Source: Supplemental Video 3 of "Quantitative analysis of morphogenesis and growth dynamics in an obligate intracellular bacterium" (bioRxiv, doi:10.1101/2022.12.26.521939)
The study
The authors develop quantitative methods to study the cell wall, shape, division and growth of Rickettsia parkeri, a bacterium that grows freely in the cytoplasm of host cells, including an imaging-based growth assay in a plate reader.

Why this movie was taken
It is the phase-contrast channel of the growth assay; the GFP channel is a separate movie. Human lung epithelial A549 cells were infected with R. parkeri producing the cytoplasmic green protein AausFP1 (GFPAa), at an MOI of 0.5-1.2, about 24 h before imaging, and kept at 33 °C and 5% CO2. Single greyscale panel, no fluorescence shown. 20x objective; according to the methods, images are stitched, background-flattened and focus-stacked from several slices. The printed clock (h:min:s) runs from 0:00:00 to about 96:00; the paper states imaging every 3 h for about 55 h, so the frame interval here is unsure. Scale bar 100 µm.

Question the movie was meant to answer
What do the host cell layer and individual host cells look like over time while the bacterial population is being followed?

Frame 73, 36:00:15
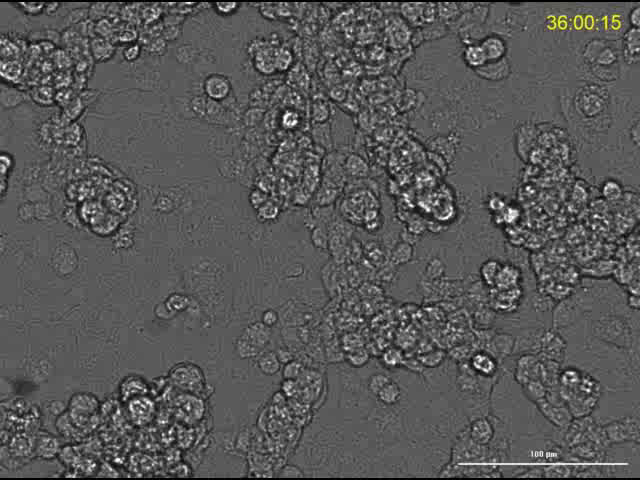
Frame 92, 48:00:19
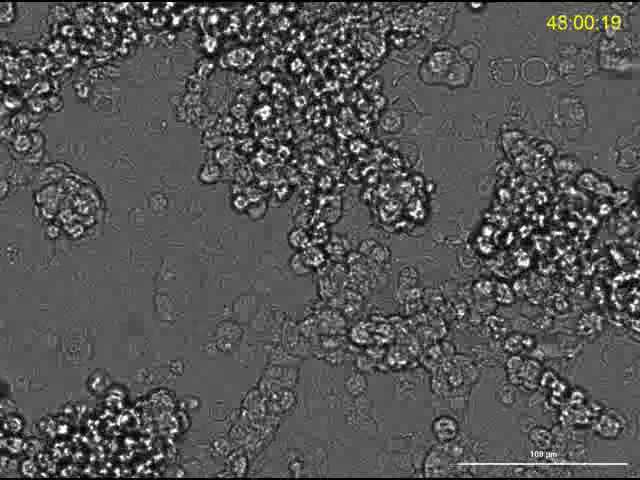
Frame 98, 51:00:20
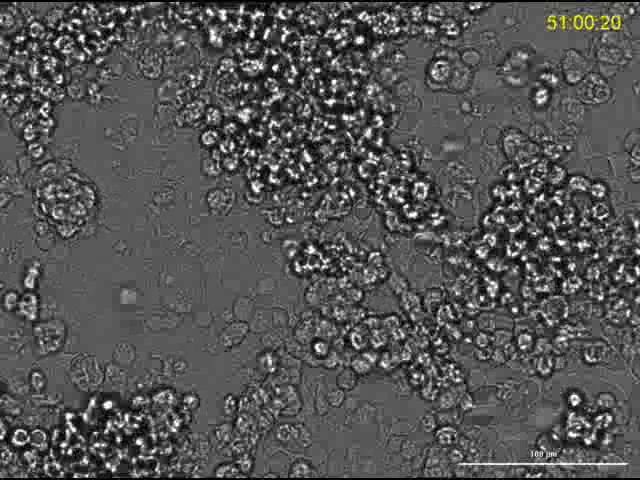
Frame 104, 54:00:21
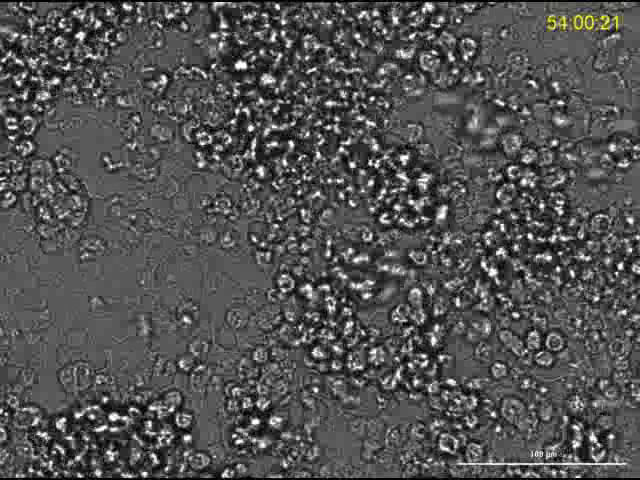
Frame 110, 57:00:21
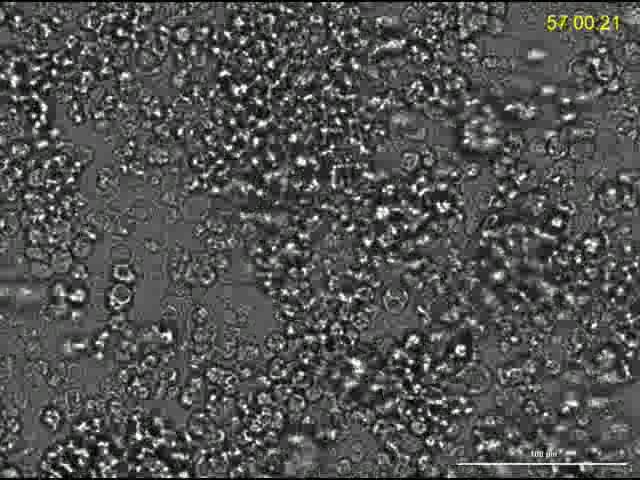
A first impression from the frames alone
Refractile rounding appears to sweep through each connected cluster as a front. Seen: at 45 h the outer part of the right-hand mound is strongly refractile while the side facing the cord is not, and by 48 h the change reaches that edge. The cord changes from its upper part first at 45 h, most of its length by 48 h, and its lower-right tip only by 51 h. The lower-left mound starts at about 42 h. Neighbouring cells change within one 3 h step. Inference: this looks ordered rather than random cell by cell, as if a bacterial invasion front, a death signal or a mechanical loss of adhesion passed along contacts. R. parkeri is known to spread from cell to cell, so the rounding front may trail an infection front by a fixed delay. Alternatives are a thickness gradient, or a focus-stack difference across thick heaps.

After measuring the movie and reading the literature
Host cells round up where bacteria brighten first
In one filmed field of heaped, Rickettsia-infected cells, neighbours turn round and bright together and the change seems to sweep across each heap, but its order mostly follows where bacterial fluorescence was already highest hours earlier, so a signal passed from cell to cell is not needed to explain it.

What could not be tested comes first: only one field has usable matched bacterial fluorescence, there is no uninfected layer, and nothing was perturbed. The cause is therefore inferred.

The ordered change is real. True samples come every 3 h and the stage moves, so I registered the images and timed when each 12 µm tile passed half of its own contrast rise. In 373 tiles, neighbours change together well beyond chance, out to about 50 µm. The right mound changes from outside (42.4 h) to inside (45.9 h), as first reported. But the lower-left mound starts on its own at about 43 h, the cord tip is not clearly last, and an island on the left waits until about 60 h. This is several starting places, not one wave.

The paper's GFP movie allows the key test. Video 3 aligns stably within Video 4, and Supplementary Fig 3A prints the same field with its GFP. Bacterial fluorescence at 36 h predicts rounding time (rho -0.66; -0.56 allowing for early texture, my stand-in for thickness), while texture adds nothing once GFP is known. About 400 random crops of the GFP movie never do as well. In 37 larger blocks, 14 of 18 bright blocks were early against 4 of 19 dim ones. Neighbours' state adds almost nothing to GFP in predicting the next change (AUC 0.878 to 0.881). A signal along contacts is not needed, though a weak one is not excluded.

Several results cut against a simple story. Delays vary from 3.6 to 11 h between regions and no sharp load threshold appears. In the GFPuv panels, heaps are rounded at 48 h while their GFP is faint and does not mark them. Depth-summed light could still carry some thickness information. Order is also strong in heaped Video 1, weak in flat Video 5 and absent in flat Video 7.

One caution for any reuse: Supplementary Fig 3 labels this field as Vero cells, whereas the video legend says A549. I therefore write only 'host cells'.

The paper prints the relevant pictures but, in what I read, does not analyse them. Density-ordered timing is known for Listeria growth, and late rounding for R. parkeri. This is an expected consequence of infection, newly timed in one field. Next: original 16-bit stacks with height and a death dye.

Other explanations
1. Signal through contacts (about 10% as main cause, about 20% as a minor contributor). For: neighbour state alone raises AUC from 0.766 to 0.821, and its coefficient stays positive with GFP included (0.37). Against: GFP alone gives 0.878, adding neighbours 0.881 (1507 tile-steps, 285 events); isolated mounds start separately. Not excluded.
2. Thickness, crowding or focus-stack effect (about 20% as main cause). For: early texture predicts onset (rho -0.41); heaped fields show the clearest order; GFP sums over depth; images are stacked from 10 slices; the GFPuv pair. Against: the texture effect vanishes with GFP controlled; the left island is heaped yet dark in GFP and late. Texture is an imperfect height measure, and height was not measured.
3. Travelling invasion front with fixed delay (about 10% in this strict form). Spread surely helps make the infection map, but the delay varies, and the map keeps its order from 30-36 h. The lower 27 h correlation (0.61) leaves room for some early redistribution or noise.
4. Rounding itself raising GFP: may add to late signal, but GFP at 27-36 h mostly precedes the change.
5. Collective loss of adhesion: untested; could make a loaded patch round together.
These are not mutually exclusive.

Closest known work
Nearest opened: PMC11838505, Listeria foci where growth slows first in the dense centre and later outward. Same idea that local bacterial density sets a space-time order; differs in organism and readout (bacterial growth, not host rounding). PMC11796396 (opened): R. parkeri spreads between A549 cells into foci by 2 days, and infected Vero layers round and lift at about 5 days; no local timing against load. PMC5933787 (opened): R. parkeri plaque-size mutants; no cell-level timing. PMC9257086 (opened): Listeria-infected cells squeezed into mounds by uninfected neighbours; here heaps exist early. PMC11639682 (opened): ferroptosis waves at 5.5 µm/min, which would cross this 380 µm field in about 70 min, faster than the spread of onsets here. PMC4807063 (abstract only): sorting R. prowazekii-infected cells by burden. What is left as new: only the tile-by-tile timing of rounding against earlier R. parkeri fluorescence, in one field.

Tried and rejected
Fixed contrast threshold for onset: biased by starting contrast, replaced by own half-maximum. Registration script failed on a software option; a later script returned no output and was rerun. Single-origin wave: rejected. Sharp GFP threshold: not supported. Video 1 with Video 2: no reliable alignment (mean correlation 0.27). Chance alignment of GFP and onset: rejected with about 400 random crops. My earlier statement that flat layers show no order, made by eye, was wrong for Video 5, which has weak order.

